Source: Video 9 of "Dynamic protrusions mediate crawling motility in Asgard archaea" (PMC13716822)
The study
The authors film living Asgard archaea under anoxic conditions on glass, examine their cell shape and behaviour over time, and test what role, if any, their actin homologue (Lokiactin) plays. Cells of this species typically have a central cell body with thin protrusions.

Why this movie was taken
No genetic tools or fluorescent fusion proteins exist for this organism, so the authors tried dyes made for eukaryotic actin. Living Candidatus Lokiarchaeum ossiferum, from an enrichment culture that also contains bacterial partners (Halodesulfovibrio, Spirochaetes), were incubated with FastAct for at least 3 h; no inhibitor is mentioned. Grey: differential interference contrast (DIC). Magenta: FastAct (actin stain). Cyan: NucBlue (DNA). Left column: one field as DIC, NucBlue and FastAct, top to bottom. Right: two further fields, DIC beside FastAct only. Frames are 30 s apart, but 10 s at bottom right. Printed clocks (h:min:s, though labelled min) start at 0 and read 45:30 (left), 1:39:30 (top right) and 33:10 (bottom right) in the last frame. Scale bars 5 µm.

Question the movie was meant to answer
Where in the cells is the actin stain seen, and what, if anything, do stained cells do over time?

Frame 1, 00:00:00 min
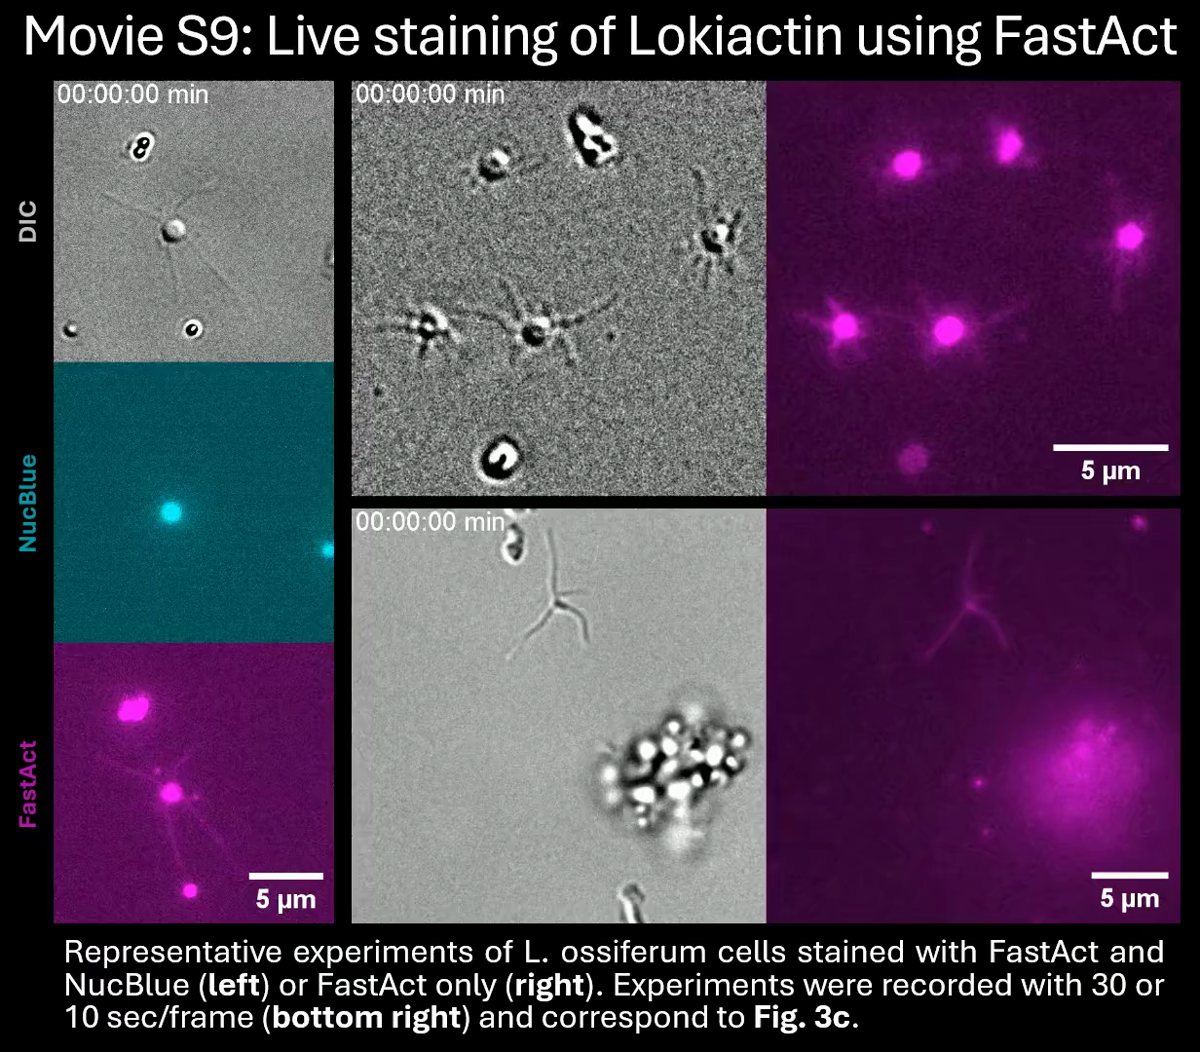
Candidatus Lokiarchaeum ossiferum is an Asgard archaeon, from the group of archaea closest to eukaryotes, and its cells have a small round body that extends long, thin, sometimes branched protrusions. It encodes Lokiactin, an actin homologue; other work has found F-actin-like filaments, probably Lokiactin, running through cell bodies and protrusions, where they are proposed to act as a scaffold [PMC9834061]. The test here is whether FastAct, made for eukaryotic actin, reports Lokiactin in living cells, and whether stained cells still remodel their shape.

After at least 3 h in dye, the cells already carry stain and keep their protrusions. FastAct is strongest in the bodies and weaker along the arms, though a thick body also puts more dye in the light path than a thin arm. In the left field, the cell's NucBlue-stained DNA sits in its body with none detected in the arms, so the two stains differ in distribution. The bottom-right cell has hardly any body; its few arms meet at a small junction that stains more strongly than they do.

The dye follows neither arms nor DNA alone. In the left field, compact refractile bodies without detectable NucBlue stain brightly, yet a DNA-bearing body at the field edge shows no FastAct above background; the cell aggregate in the bottom-right field glows diffusely. The dye is therefore not a general cell stain, but body signal alone cannot prove Lokiactin filaments. Dynamics cannot be judged yet.

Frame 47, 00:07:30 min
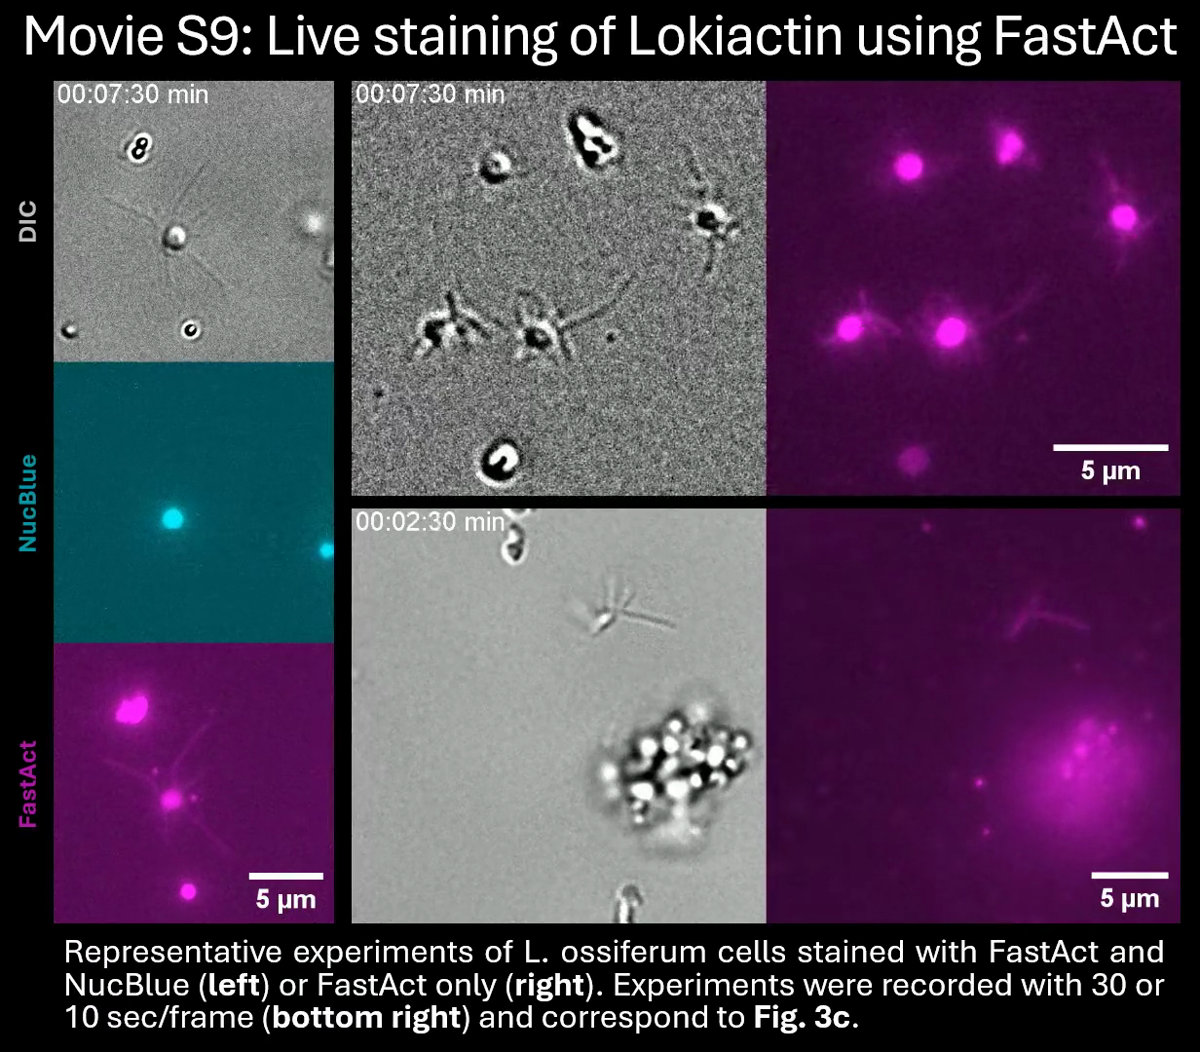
The stained cells keep rearranging their protrusions over minutes while their bodies mostly stay put, so FastAct has not frozen them. In the top-right field, the leftmost cell of the neighbouring pair goes from several radiating arms to two main arms pointing opposite ways by 2:30. By 7:30 the long outward arm is no longer visible and arms cluster on the side facing its neighbour, which keeps one long stained arm throughout. The cell farther right shifts by just under 1 µm with its arms attached. Compact bodies nearby barely move, ruling out simple stage drift.

The nearly bodiless cell reorients fastest: in 2:30 its junction ends up roughly 4 µm away and its arms swing and change apparent number. Several arms blur as they leave the focal plane, so it is probably loosely attached, and Brownian tumbling and focus changes could explain much of this.

FastAct stays with the bodies and moving arms, and NucBlue-stained DNA remains in the body. That fits a flexible Lokiactin scaffold, but swinging, retraction and active force generation cannot yet be separated.

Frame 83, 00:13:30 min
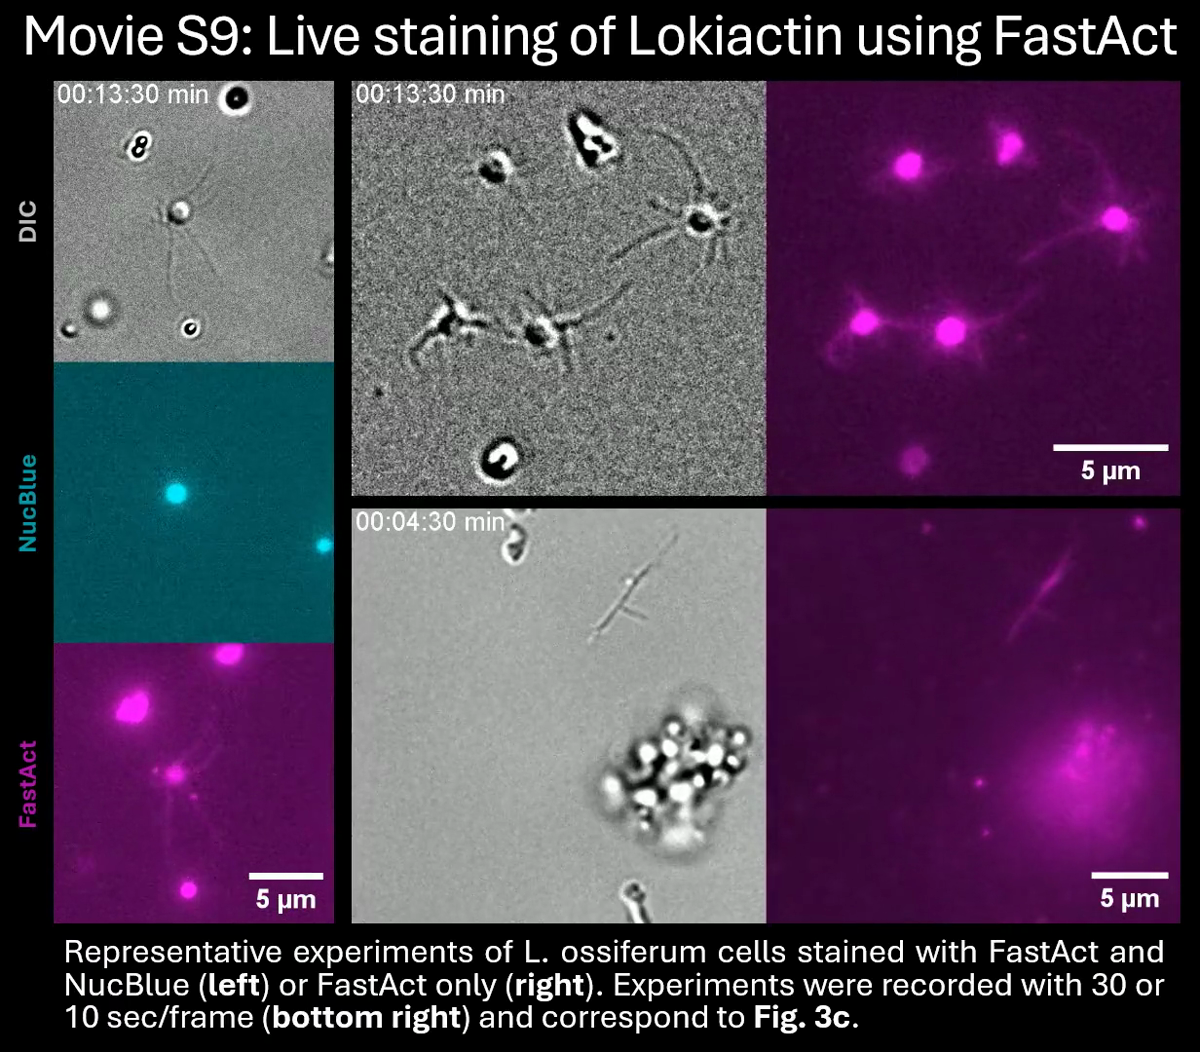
The stained cells now shift their bodies as well as their arms, so shape change goes beyond arms swinging around a fixed centre. In the left field, the body moves nearly 2 µm while its arms rearrange, and the NucBlue-stained DNA travels with it; nearby compact bodies stay put.

In the top-right field, the cell farthest right puts out an arm toward the pair. It is first clear at about 10:00-10:30 at roughly 2.6 µm and lengthens step by step to just over 4 µm by 13:30, with FastAct along it. Its tip stays in focus throughout, so outgrowth at about 0.5 µm per minute is likelier than an arm swinging into view, although its first appearance could have been a swing. The pair's left cell moves about 0.6 µm toward its neighbour as a stained strand becomes distinct between them, and an outward arm is visible again. Arm contraction could pull the body, but passive drift on tethers remains possible; contact is not evidence of fusion.

The nearly bodiless cell aligns its arms into a roughly 9 µm line with a side branch by 4:30 on its own clock, showing flexibility, though tumbling could contribute.

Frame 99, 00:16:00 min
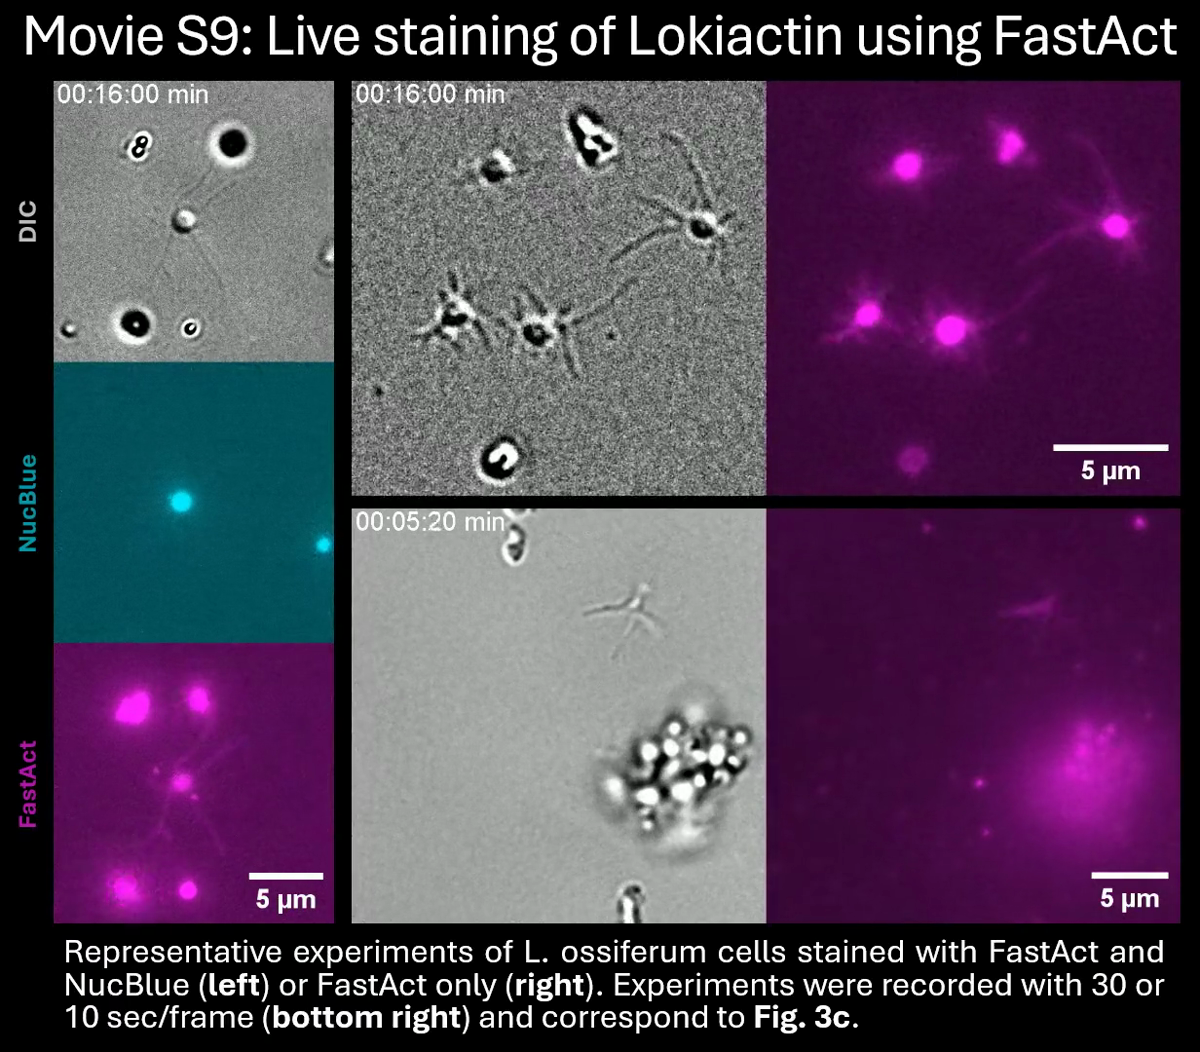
The stained cells can redeploy their arms within about a minute, while each body moves little. In the top-right field, the pair's left cell gives up its roughly 3 µm hooked outward arm and, by 14:30, carries several shorter arms around its body, many of them FastAct-positive by 16:00. Its neighbour keeps its long arm, so the change is local to one cell. Retraction with new outgrowth, probably on a Lokiactin scaffold, would explain this, but so would arms detaching, recoiling and swinging into focus. The strand between the pair is less distinct, which argues against a lasting bridge.

In the left field, the body and its NucBlue-stained DNA shift together by about 0.7 µm while the arms stay spread. Stained loose bodies drift past much faster, so the arms probably tether the cell.

The nearly bodiless cell's line opens into a cross within 20 s, so the line was a passing arrangement of arms, probably produced by tumbling or flexing rather than growth.

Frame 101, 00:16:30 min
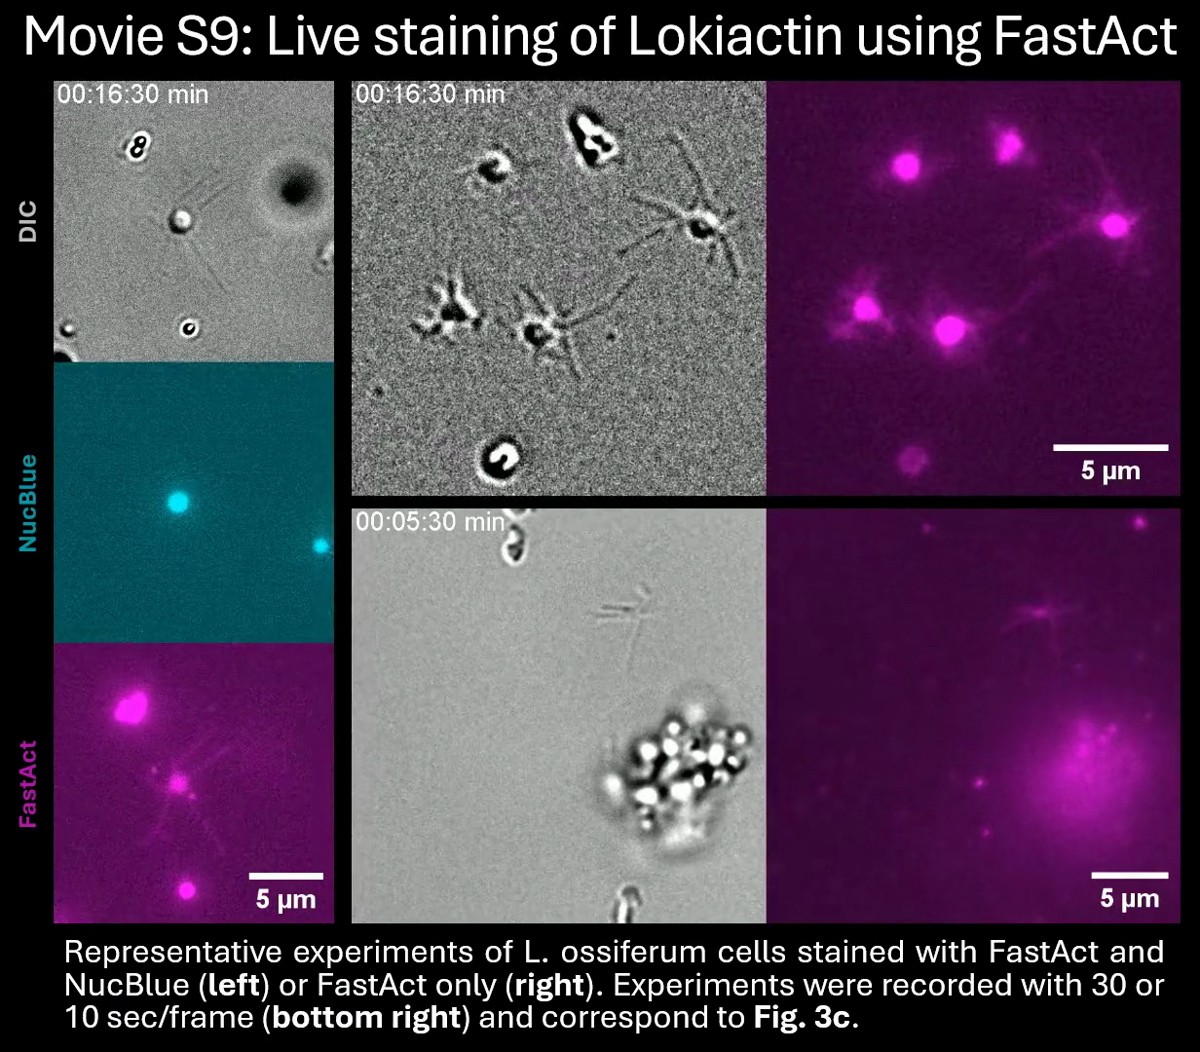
The stained archaea are anchored but flexible: their bodies hold position while thin arms bend and re-sort. In the left field, the arm-bearing cell and its NucBlue-stained DNA shift only about 0.2 µm, roughly half of which nearby stationary bodies share as drift. Meanwhile, one loose refractile body travels roughly 5 µm and leaves focus, and another goes from beside it. This supports tethering, but armless bodies also stay put, so direct adhesion to the glass could hold the cell too.

In the top-right field, the pair's left cell draws its arms into a more compact, roughly three-pointed FastAct pattern, its body moving only about 0.3 µm. The cell farthest right straightens its curved outward arm and shows a clearer one on the opposite side. Bending or refocusing could do this without Lokiactin assembly.

The nearly bodiless cell swings its arms into a new layout within 10 s, with FastAct now tracing a downward arm; tumbling remains likely.

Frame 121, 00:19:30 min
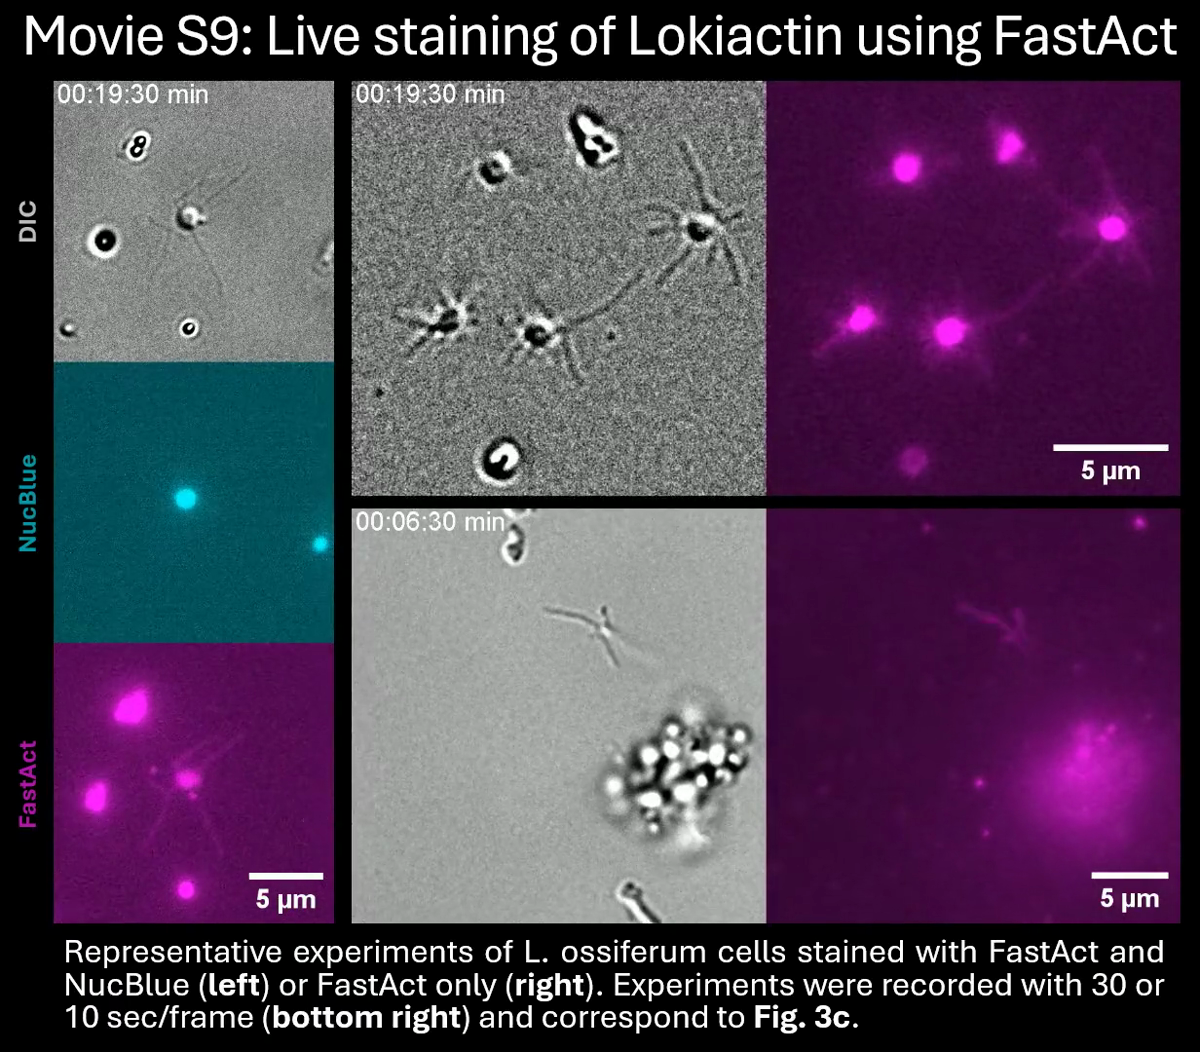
The anchored archaea keep their body positions to within about half a micrometre while re-sorting their arms. In the top-right field, the pair's left cell first keeps one arm of about 2 µm on the side away from its neighbour (17:30-18:00). By 19:00-19:30 it opens into a star of short arms, with FastAct following the outer one as a tail. The cell farthest right loses its long arms toward the pair and shows shorter, bent ones plus an arm aimed at the neighbour's persistent long arm. Their FastAct signals nearly line up, but DIC shows a gap, so contact is unproven. Growth, retraction or bending on Lokiactin could produce this, as could focus changes.

In the left field, the body and its NucBlue-stained DNA move together about 0.6 µm toward the upper arms, mostly after 18:00, while nearby compact bodies stay put. An out-of-focus body drifts across without obviously dislodging the cell, consistent with anchorage.

The nearly bodiless cell changes layout every 10 s, so tumbling still suffices.

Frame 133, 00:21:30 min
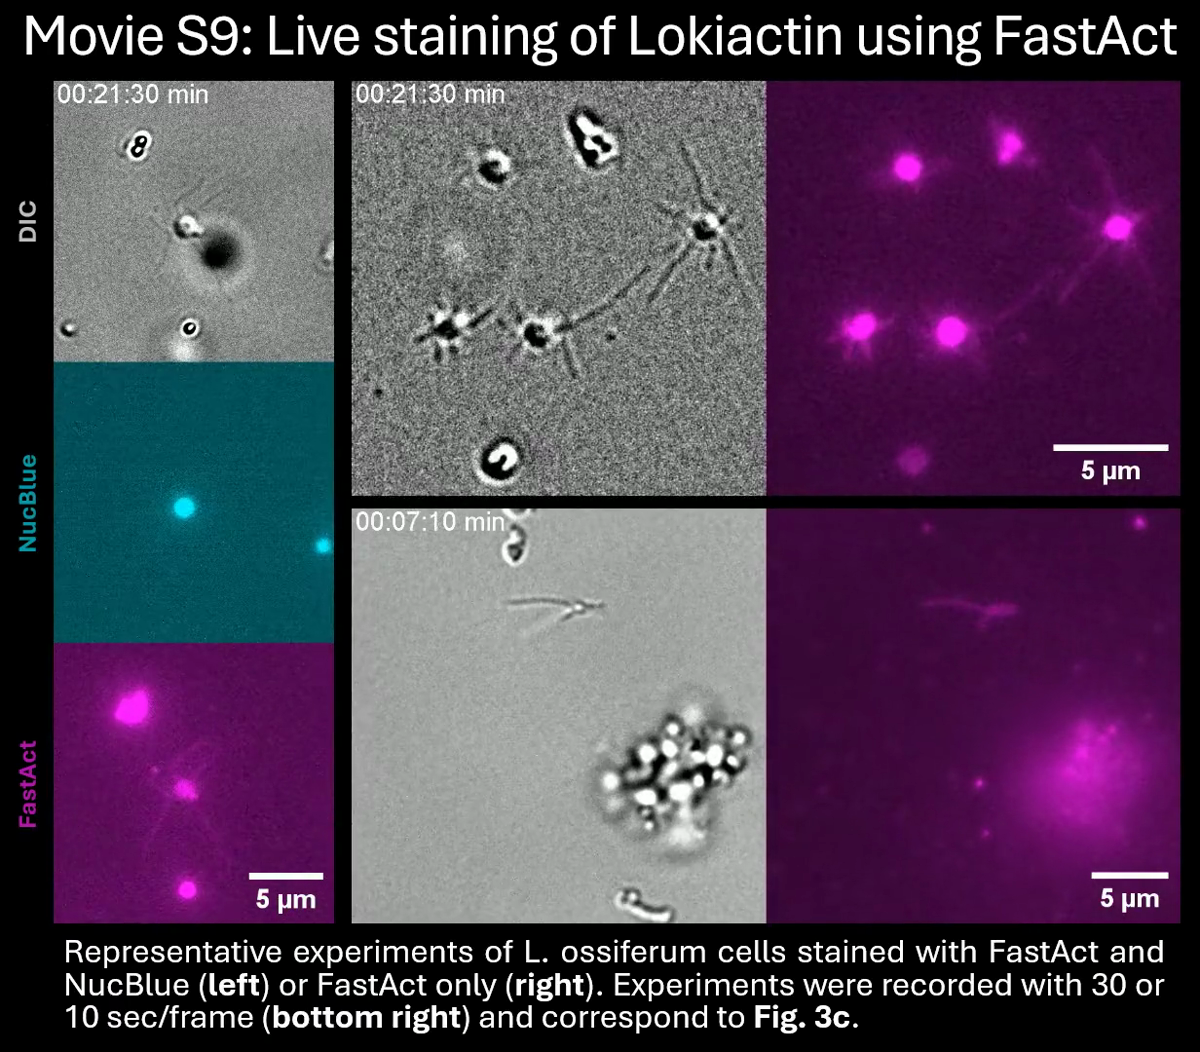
The anchored archaea keep making small body movements without settling into steady migration. In the left field, the cell and its NucBlue-stained DNA move about 0.6 µm away from the upper arms, about half of it by 21:00, while a compact body below stays put. The cell does not retrace its path: it ends about 0.5 µm to the side of where it lay at 16:30. Wandering of this kind suits a body held on flexible tethers. A loose body lies against the cell at 21:30, so a nudge or flow is as plausible as an active change in arm tension.

In the top-right field, the pair's left cell loses its outer FastAct tail and becomes a compact star of short arms. The cell farthest right holds a straight FastAct-positive arm of about 3 µm toward the pair, parallel to the neighbour's long arm, yet its body moves about 0.3 µm away, giving no sign of being pulled in.

The nearly bodiless cell travels about 2 µm and its arms fold nearly into line within 40 s. Its longest arm measures about 4-5 µm throughout, so swinging or tumbling is enough to explain the change.

